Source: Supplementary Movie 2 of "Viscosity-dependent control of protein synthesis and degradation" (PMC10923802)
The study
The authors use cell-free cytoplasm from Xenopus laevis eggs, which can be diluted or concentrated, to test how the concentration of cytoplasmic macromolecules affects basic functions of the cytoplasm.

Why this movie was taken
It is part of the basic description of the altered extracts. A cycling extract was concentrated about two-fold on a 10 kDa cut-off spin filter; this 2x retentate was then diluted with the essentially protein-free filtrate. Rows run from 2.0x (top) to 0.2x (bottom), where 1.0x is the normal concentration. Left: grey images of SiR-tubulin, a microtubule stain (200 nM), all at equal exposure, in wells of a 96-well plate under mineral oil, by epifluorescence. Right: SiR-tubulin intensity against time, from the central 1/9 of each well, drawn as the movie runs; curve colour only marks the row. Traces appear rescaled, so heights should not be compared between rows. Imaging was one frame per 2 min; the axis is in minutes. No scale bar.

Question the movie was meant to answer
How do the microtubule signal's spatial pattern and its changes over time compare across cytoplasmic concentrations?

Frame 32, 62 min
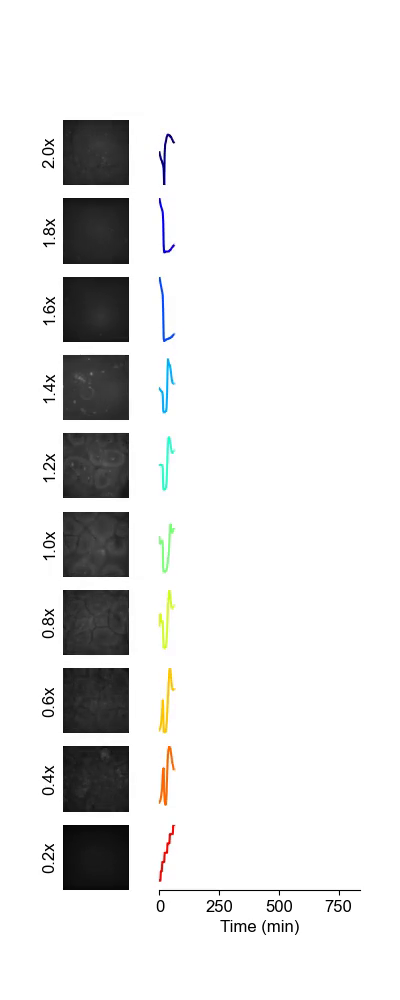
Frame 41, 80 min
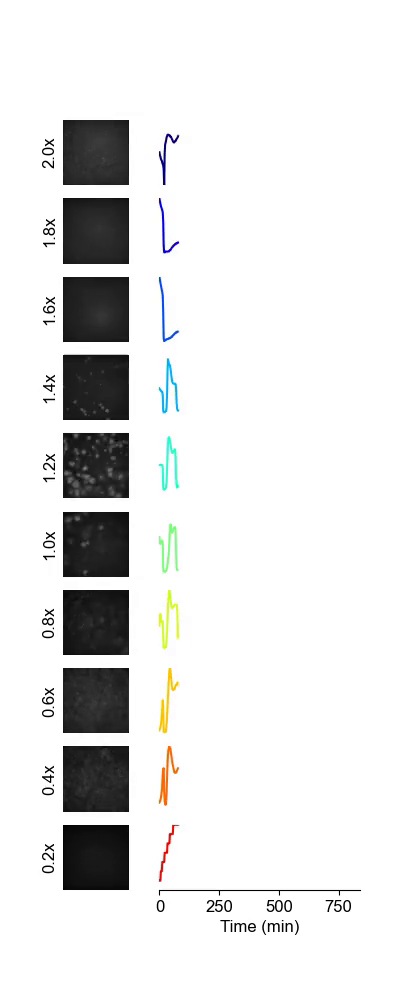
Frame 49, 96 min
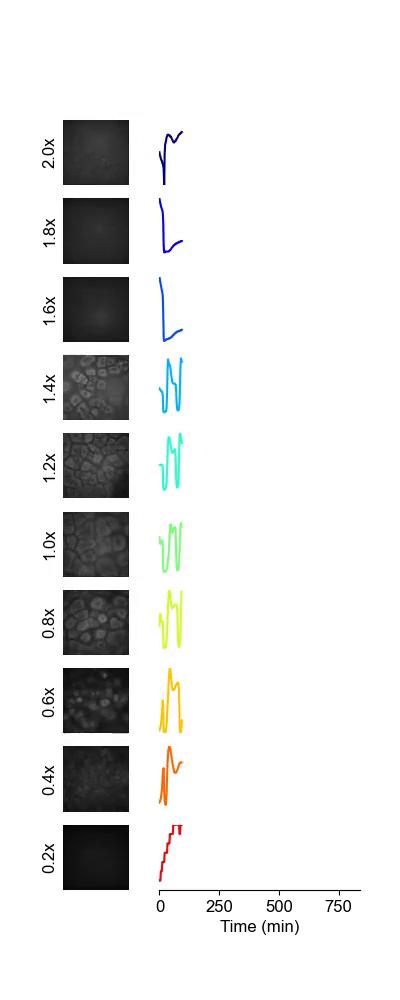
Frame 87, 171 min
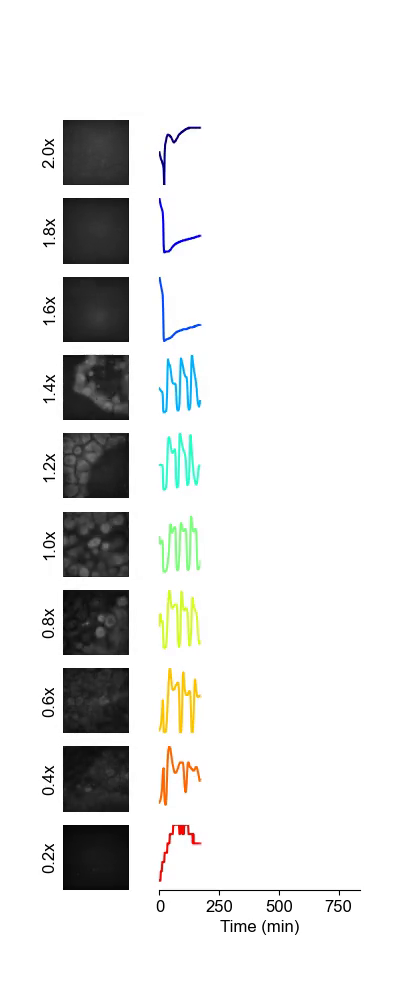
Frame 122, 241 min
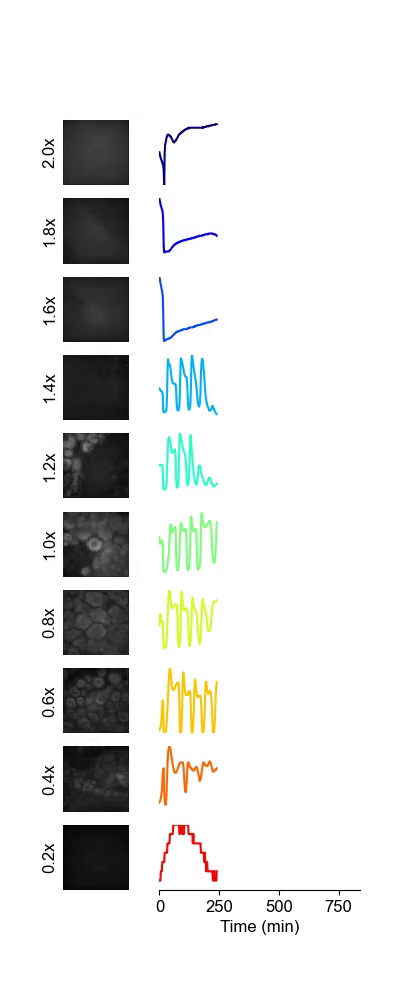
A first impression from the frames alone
Cytoplasm beside the non-regrowing void restarts its microtubules first, as if the dying edge were a pacemaker. Seen: at 121 min the 1.2x well has a row of large bright asters along the void border, while asters farther away are still small foci. At 157 min its largest asters again lie near the void. At 171 min the 1.4x well has a bright regrown band along the void edge around a still-dark interior, which fills by 175 min. In the kymograph, regrowth in these wells forms wedges whose earliest tip is on the void side (about 120 and 155 min at 1.2x, about 165 min at 1.4x). So phase runs away from the void, although the border is the next region to fail. Established: cell-cycle waves start from faster-cycling regions, and caspases can cleave cell-cycle regulators such as Wee1 in Xenopus extracts. Inference: a pre-apoptotic or locally concentrated border may run a faster clock. Alternatively, a pre-existing pacemaker sits there and fails first. The larger border asters could simply be older, or could draw on tubulin released from the void.

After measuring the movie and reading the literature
Frog cytoplasm beside dying zone cycles early
In two wells of concentrated frog-egg extract, living cytoplasm next to a spreading dead zone regrew its microtubules about 5 to 7 minutes before cytoplasm farther away in four of six cell cycles, but most other wells with dead zones did not show this, and its cause is untested.

What the movie cannot show comes first. With one tubulin stain it cannot tell whether dying cytoplasm speeds the cell cycle or whether something else does both. The effect is also not general: a clearly shortened last cycle before failure appears in 2 of 8 wells, partly in a third.

Cycling egg extract loses its microtubules at mitosis and regrows them afterwards. In the 1.2x and 1.4x wells a region appears that never regrows and then spreads; the paper labels the decline of these traces apoptosis. The first reader saw the living border of this region regrow first. That is correct. At frames 60-64 of the 1.2x well a string of asters lies along the void, and at frames 84-88 of the 1.4x well a bright rim surrounds a dark interior. In 4 of 6 measurable cycles the border leads tissue 15-25 pixels away by 2.5 to 3.7 frames, about 5-7 min, in every border sector. In the last two cycles at 1.2x the sectors disagree. The same masks laid on early cycles of other wells reach such a lag in 1 of 224 placements.

History tells more. In 3 of the 4 clear cycles the same pixels had no lead one cycle before; in the fourth (1.4x C3) they did. Collapse is early as well as regrowth, so brighter or older asters are not enough. Pixels that fail next were the early ones, and the last period is shortened by 2.1 frames at 1.4x and 1.1 at 1.2x. The lead therefore moves with the edge in these two wells.

Elsewhere the picture differs. In Movie 1 the 1.0x border leads by about 5 frames, but most of that was already there a cycle before. At 0.9x and 0.8x the border is last. In the main movie the 0.8x lead is wholly inherited. At 1.0x and 0.6x the last period is not shortened. Perhaps a small speed-up shows only where the phase was nearly flat; that is inference.

The paper reports mitotic waves and apoptosis but not this timing. The nearest work, Afanzar et al., describes mitotic sources at fixed well edges, on average 3.5 min early. What is left as new is a moving edge of failing cytoplasm as such a source, in two wells of one experiment. A gradient that both speeds the clock and kills is at least as likely as an effect of dying. A Cdk1 sensor with a caspase reporter and inhibitor would decide.

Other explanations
1. Common cause: a gradient of stress, energy or concentration spreading from one side both speeds the cycle and kills. For: lower side of 1.4x already led before the void (42.4 vs 43.8 frames); Movie 1 1.0x and main 0.8x leads were largely inherited. Against a fixed source: no prior lead in 3 of 4 clear cycles, and the lead follows the moving contour. Not separable here: 0.45.
2. Wave inherited from, or sent by, faster tissue that then died. For: pixels that died next were already early; a wave entering new territory also shortens one period. Against: the phase field was nearly flat before 1.2x C3. 0.3 as a contributor. In main 0.8x (lag 3.6, prior 3.8) this explains the lead fully.
3. Measurement. For: an absolute threshold weakens 1.2x C4; blur of the dead edge may make border collapse look early and its dark interval long; retraction was not measured, because optical flow was confounded. Against: half-rise and steepest rise agree; masks in control cycles give about zero. 0.1.
4. Tubulin or dye released from the void. Could brighten border asters; does not explain earlier collapse. 0.05 as sole cause.
Wells against a general rule: Movie 1 0.9x and 0.8x (border last), main 1.0x (last period +0.3), main 0.6x (+1.8). Main 0.8x gave -11 from only 34 pixels and is unreliable.

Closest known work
Nearest: PMC7755385 (Afanzar 2020, opened by passages). Same: SiR-tubulin style heat maps, mitotic sources at nuclei (about 10 min early, 20%) and at well edges (3.5 +/- 3.4 min). Different: fixed well edges; apoptosis mentioned only as a possible reason that some wells stop. Left as new: a moving edge of failing cytoplasm that leads, seen in two wells.
PMC7314552 (Nolet 2020, opened by passages). Same: boundaries can be pacemakers, and pacemakers compete. Different: fixed tube ends.
PMC11237086 (2024, opened by passages). Same: extracts and dilutions, mitotic (60 um/min) and apoptotic (27.5 um/min) waves, early synchrony then waves. Different: waves treated separately; no interplay in the passages read.
Other hits seen as search openings only. The Wee1-caspase link was searched once and no supporting extract paper was found. Cheng and Ferrell 2018 and 2019, cited in these papers, were not opened.

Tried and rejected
General pacemaker claim: rejected (Movie 1 0.9x and 0.8x; last-period test). Repeat in Movie 1 1.0x: my earlier reading was too generous, since most of the lead was already there one cycle before. Main 0.8x: lead fully inherited. Movie 1 0.9x (243-258; rho 0.72) and 0.8x (230-246; rho -0.73): the 'void' mask may include interphase tissue, so not counted either way. The 0.8x window 250-265 may share this problem. 1.4x C5: no far pixels. Optical flow for retraction: -1.7 to +6 px at the border, driven by fading, unusable. Main 0.8x last-period value (-11 frames, 34 pixels): unreliable. Wee1 mechanism: untestable here. The last-period test relies on automatic peak detection and neighbouring pixels are not independent.

